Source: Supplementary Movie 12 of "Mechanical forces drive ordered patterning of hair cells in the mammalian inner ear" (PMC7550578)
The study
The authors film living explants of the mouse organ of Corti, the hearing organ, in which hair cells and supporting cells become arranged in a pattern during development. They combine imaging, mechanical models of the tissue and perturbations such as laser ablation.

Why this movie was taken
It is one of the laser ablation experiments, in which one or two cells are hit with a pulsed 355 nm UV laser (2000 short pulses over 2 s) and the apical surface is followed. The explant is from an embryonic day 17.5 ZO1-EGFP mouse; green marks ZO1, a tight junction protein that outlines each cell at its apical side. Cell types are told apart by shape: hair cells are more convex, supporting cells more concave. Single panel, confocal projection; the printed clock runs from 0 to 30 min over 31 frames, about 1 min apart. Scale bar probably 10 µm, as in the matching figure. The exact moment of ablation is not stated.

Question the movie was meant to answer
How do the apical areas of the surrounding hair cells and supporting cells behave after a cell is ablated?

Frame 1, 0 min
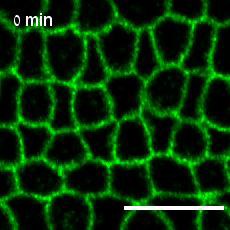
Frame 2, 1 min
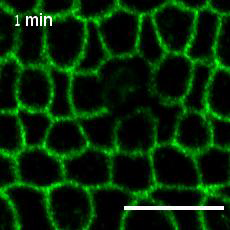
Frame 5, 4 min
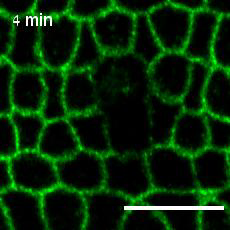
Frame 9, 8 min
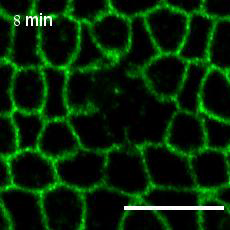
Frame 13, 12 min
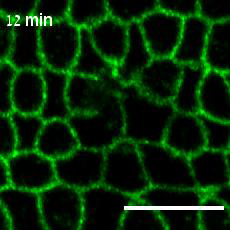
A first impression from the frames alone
A ZO1 spot inside the dead cell's space may seed or anchor the inner end of the new supporting cell junction. Frames: a compact bright ZO1 spot appears in the remnant at 3 min and a spot in about the same place is seen in most frames from 6 to 10 min. At 10 min the new supporting cell-supporting cell line rises from the pillar-cell border and its inner end lies at this spot, so ZO1 is present at both ends before the line is continuous. Inference: the neighbours may converge on junctional material left by the dead cell instead of building the seal only from their own leading edges. Alternatively the spot is debris that the junction happens to meet, or the contracted apical ring of the dying cell. The notes describe the line but do not trace this spot.

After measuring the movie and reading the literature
A dead cell's bright speck meets new junction
In one laser wound in the developing mouse hearing organ, a bright speck of junction label in the remains of a destroyed cell ends up at the tip of the new border formed as the wound closes, but this single movie cannot show whether the speck helps to build that border.

The tests that would decide this cannot be run: there is one lesion, one colour and one frame per minute. What follows is about one spot in one movie.

Two adjacent cells are lost, a second-row supporting cell and the first-row hair cell below it (Fig. 4c). The supporting cell leaves a faint ZO1 cloud with one compact spot in it. The spot exceeds all 460 peaks measured inside intact cells in 8 of 10 frames from 1 to 10 min; it is weaker at 2 min and lost in background at 5 min.

Is it one object? Across the 5 min gap it jumps about 0.7 µm to the left. I asked whether the dead-cell cloud, with the spot masked out, does the same. From 3 to 6 min it moves left in 12 of 12 settings, by 0.5-1.1 µm; from 4 to 6 min the direction is the same but the size is poorly determined. Synthetic shifts were recovered 4 of 4, and only 1.4% of 289 intact boxes gave a comparable shift. The vertical shifts often disagree, and after 7 min the cloud cannot be followed. The simplest reading is remnant material carried with the dead cell, but two separate objects remain possible.

The line first appears at the pillar-cell border, at 7-8 min. At 9 min about 2.7 µm of near-background space separates it from the spot; at 10 min they are nearly joined, and by 11-12 min continuous. A punctum stays at that end to about 16 min. So the reader's order of events holds, but visible growth starts at the opposite end: the spot may be an end point, not the first site of growth. The coincidence is weak evidence. The straight extension of the stub misses by 0.4-0.5 µm, and 26% of remnant pixels lie within 1 µm of the line's top.

Two labels need correcting. The spot is at the lateral end. At 10 min the authors segment the line as the border between the right supporting cell and the open remnant, and only by 20 min as a border between two supporting cells.

None of the five other movies opened has a second ablation. The source shows the spot in Fig. 4c without comment. ZO-1 puncta that elongate into belts are known (PMC11324514), as are new tight junctions between supporting cells after hair cell loss (PMC4891731). What is seen: a spot that meets the new border in 1 of 1 lesions. What is untested: its origin and any seeding, about 10%. Photoconverting ZO1 in the target alone, at 5-10 s intervals over several lesions, would decide.

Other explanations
1) Seed or anchor made of target-derived junctional material: about 10%. For: spot before line; gap at 9 min that fills by 12 min; punctum kept at the line end. Against: the visible line starts at the opposite, pillar-cell end; straight extension misses by 0.4-0.5 µm; protein origin unknown; 1 lesion. Geometric chance: 7% of remnant pixels lie within 0.5 µm of the line's top and 26% within 1 µm. This is post hoc and partly circular, because the line path used includes the punctum and its top was set at y = 90; it does not discriminate seed from debris.
2) Two objects: remnant debris in f2-5 and a neighbour's nascent ZO1 punctum in f7-11 and later: about 20%. For: f6 gap and 0.7 µm jump; puncta that elongate and fuse are established. Against: leftward cloud shift over the same interval; the visible right wall fragment is about 2.5 µm away at 6-8 min.
3) Laser scar or autofluorescence: about 10%; one green channel cannot exclude it. By-eye mapping puts the drawn ablation mark about 0.5-0.9 µm from the spot (inference; registration across ablation r = 0.57), so this neither supports nor excludes it.
4) Noise, focus or compression: rejected for the bright frames (f4, f5, f7-11 at 1.5-3.4 times the intact maximum); f2 is only slightly above it, f3 and f6 below. Maximum projection may superimpose depths.

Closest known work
Nearest opened: PMC11324514 (passages): in MDCK cells ZO-1 condensates nucleate at nascent contacts, elongate and fuse into a belt at 0.53 µm/min. Same: puncta before a continuous line. Different: calcium switch, living cells on both sides, no dead-cell material. PMC4891731 (passages): supporting cell apices expand and form new tight junctions after hair cell loss; fixed tissue, no spot. PMC7550578 (source): same event, spot visible but not discussed in the passages read. Left as new: only that, in 1 of 1 lesions seen, a spot in a dead cell's remnant coincides with the end of the new border. Ten searches of titles and abstracts (35 among them) gave no listed abstract describing dead-cell material seeding a neighbour junction; unlisted or closed papers may exist.

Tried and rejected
Phase-correlation drift was unstable around ablation, replaced by masked correlation. Cloud registration that included the spot was repeated with it masked, then with 12 box and mask settings, synthetic shifts and intact-tissue controls: direction holds, size does not; the largest box, which takes in more of the surroundings, gives only -1 to -2 px from f5 and f6. Hole centroid and cloud edge failed and were not used. Delamination movies cannot resolve a spot. The idea that the line is the old right wall sweeping in was rejected: that wall fades about 2 µm away.

